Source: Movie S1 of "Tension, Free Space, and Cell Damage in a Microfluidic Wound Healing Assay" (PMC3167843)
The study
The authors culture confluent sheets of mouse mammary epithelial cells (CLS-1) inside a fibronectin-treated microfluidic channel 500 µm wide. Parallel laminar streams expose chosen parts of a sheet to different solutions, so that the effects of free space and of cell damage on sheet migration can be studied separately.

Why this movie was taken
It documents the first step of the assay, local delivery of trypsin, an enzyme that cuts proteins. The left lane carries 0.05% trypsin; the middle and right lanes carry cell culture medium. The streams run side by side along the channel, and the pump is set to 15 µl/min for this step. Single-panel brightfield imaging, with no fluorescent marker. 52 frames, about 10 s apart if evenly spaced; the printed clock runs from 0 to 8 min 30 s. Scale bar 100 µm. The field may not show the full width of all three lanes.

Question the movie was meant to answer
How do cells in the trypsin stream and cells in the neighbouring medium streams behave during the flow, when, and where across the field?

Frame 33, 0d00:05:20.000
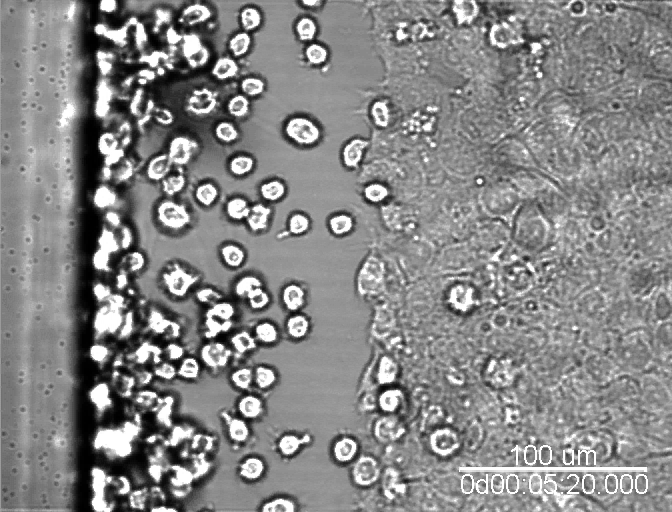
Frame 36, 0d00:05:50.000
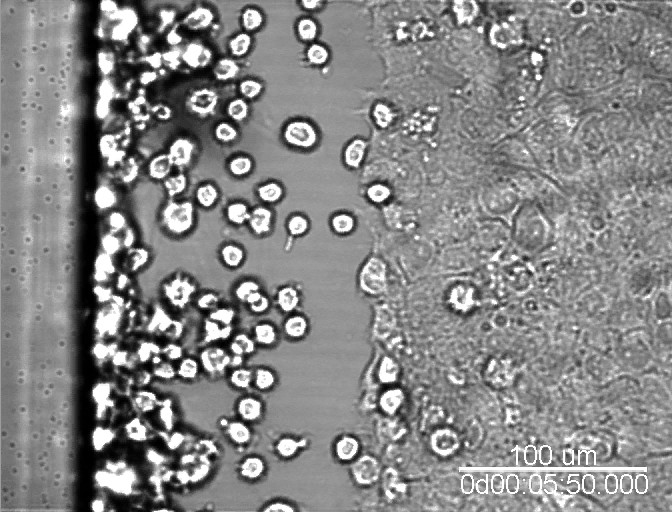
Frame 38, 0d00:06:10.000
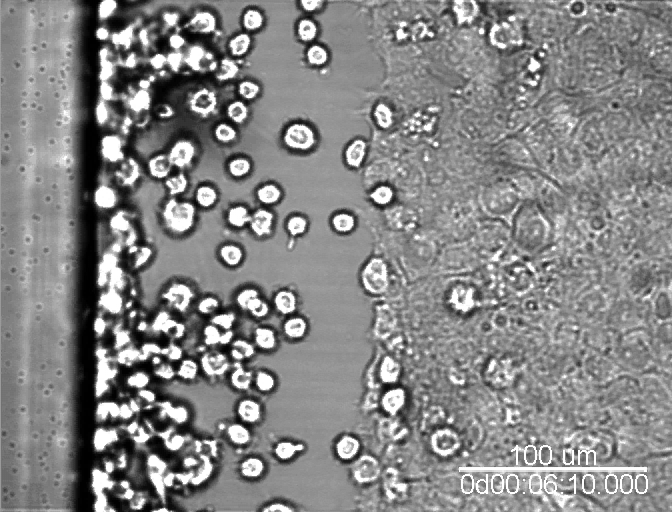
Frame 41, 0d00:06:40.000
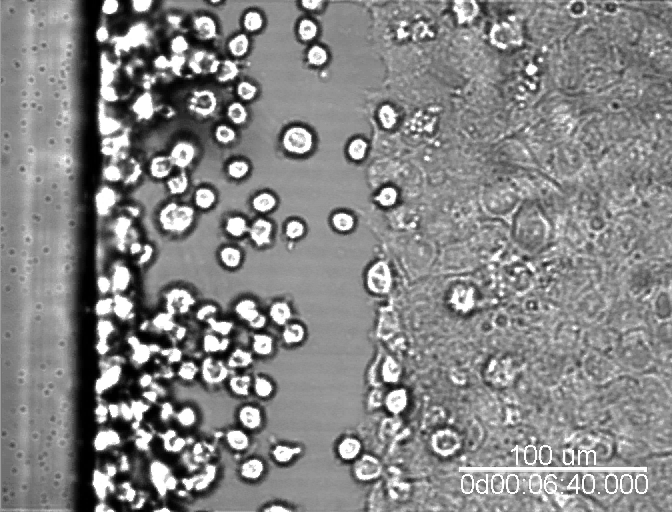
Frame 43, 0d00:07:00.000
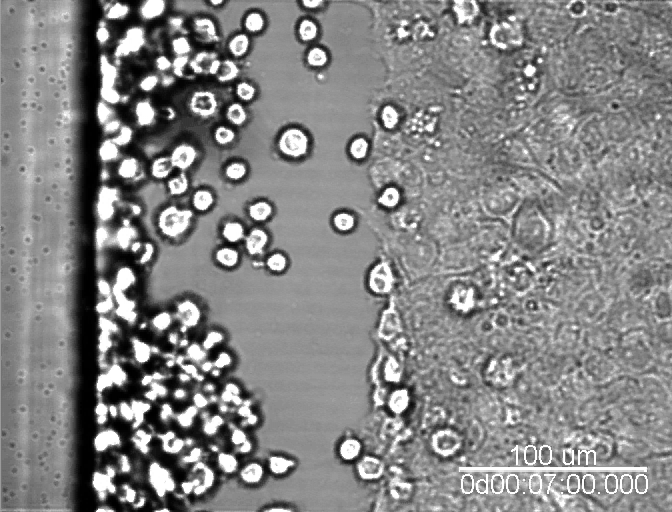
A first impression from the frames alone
Edge recoil pauses, restarts as the pile thickens, and nearly stops when the pile leaves. By the earlier measurements, the margin recoils, almost pauses between about 5:20 and 6:10, speeds up from 6:40 to 8:10, then nearly stops once the wall-side cells vanish. Simple relaxation after adhesion loss should slow steadily, not restart. A guess is hydrodynamic feedback: released cells clog the enzyme lane, push the trypsin stream sideways onto new border cells, and the interface springs back when the clog clears. In that case the cut width would depend on cell debris as well as pump settings. A delayed second step of adhesion failure, or a pump change, could give the same timing.

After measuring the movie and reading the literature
Trypsin stream wanders while sheet edge recoil changes
In one film the edge of a cell sheet slows, speeds up and then brakes while a line, probably the boundary of the enzyme stream, shifts sideways, and in the dense panel of a second film the sheet moves fast only around the time such a line sweeps over it; whether the stream causes this was not tested.

The deciding test, an inert dye or beads showing where the trypsin stream runs, cannot be done on these files, so cause stays inferred. What is seen is that the margin of a mammary cell sheet recoils unevenly. Eight tracked edge features slow to a median 1.1-1.4 µm/min by 5:40-5:50 (7 of 8 slow), speed up from about 6:00 (8 of 8), again from 7:20 (8 of 8), and brake when the wall-side cells vanish (8 of 8). Drift is under 0.6 µm. The reader's timing holds, though the edge never stops and the braking is seen for only 20 s.

A straight line, probably the refractive boundary between trypsin and medium, is plain in the gap at frames 50-52 and can be fitted under the sheet from frame 37. Both outward shifts accompany acceleration, and a 50 µm jump past the edge accompanies braking. But two earlier inward shifts do not fit well: one slowed 4 of 8 markers, the other preceded faster recoil. Overall correlation is weak (0.47, p 0.06; 0.32 without the last frames), and cell cover correlates more strongly (-0.86), though it trends with time. Digestion already under way could explain the lag; that is untested.

In Movie S2, the only other testable movie, the dense panel's line sweeps 53 µm out in 30 s and returns. Tissue in the strip it crosses moves 2.5-4.6 µm/min for four intervals, starting about 10 s later, and is almost still before and after. Fake lines produced no motion. The correlation, 0.78, is the largest positive of 15 circular shifts, but two negative shifts are larger in size. The sparse panel lacks such a sweep or burst, apart from a slight late speed-up.

The visible pile is a weaker cause: its cover shrinks during the restart, the line stays straight beside an uneven pile, and S2 needs no pile departure. An upstream or inlet event is more likely, and the final jump may even be the operator adding medium, as Methods describe.

The nearest known work is the source paper itself, which warns that inlet occlusion or upstream cell release can destabilise trypsin flow. Figures 1-3 show no time course. Deliberate stream steering is also known. What is left is a label-free readout in two cultures and a caution: the single density comparison in S2 is confounded by a moving stream. It says nothing yet about the paper's grouped data.

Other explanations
Not mutually exclusive. (1) In-view pile steers the stream (reader's guess), about 20%. For: snap-back and pile loss coincide (1 event); cover correlates with speed more strongly than the line does (rho -0.86 against 0.47), and contrast 0.65. These variables trend in time and the cover sign is opposite to a widening clog. Against: line straight beside an uneven pile; it reverses in 10-20 s; S2 dense sweeps and returns without pile departure. (2) Upstream or inlet event moves the line, about 55% as its cause. For: line shifts along the whole field; blurred patches, perhaps passing clumps, in S2 dense frames 4-5; authors name these causes. Methods also say medium was added to reservoirs 2 and 3 after clearance, so the last jump may be operator-made. Not observed directly. (3) Delayed adhesion failure with a steady stream, about 20% as sole cause: fits fast recoil at frames 47-49; fits the sudden braking poorly. (4) Flow or shear pushing the edge: not measurable, not excluded; one rounded cell in the gap stayed put (1 cell). (5) Drift or optical displacement: excluded for net motion.

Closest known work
Nearest: PMC3167843 (opened in part), the source: already proposes that released or occluding cells destabilise the trypsin flow, but presumed, for loss of contact in S10. PMC2653636 (opened, passages): pressure shifts a laminar interface and cell calcium follows its position; deliberate, no protease or sheet. PMC9844832 (opened, passages): deliberate stream shifting, including trypsin collection of cells. PMC6934480 (opened, passages): trypsin flow-focusing wounds, 102-128% of simulated width. PMC12731330 (opened, passages): exposure time affects wound width. PMC11356282, PMC9954450, PMC4568460: search listing only. Left as new: the label-free line in S1 and S2 and its timing against recoil, in 2 cultures.

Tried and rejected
Texture-edge segmentation failed in many frames; marker tracking used. First interface fit was unstable, halves disagreed; replaced by warped subtraction of frames 50-52. Injection: 4 of 4 within 1 px on frame 52, an easy case next to its reference; 1 of 4 on frame 31, so positions before frame 37 are not used. S2 sparse automatic fits unreliable (R2 often below 0.4); its stability is judged from profiles and kymograph, with a small wallward shift near frame 10. Sparse tissue at 80-240 px also speeds up slightly at frames 12-14 (1.6-1.9 to 2.4-2.6 px per step) without a large sweep, which is mildly against the reading. Integer-pixel NCC hid slow motion in S2; optical flow used. Dye and bead test cannot be run on these files.

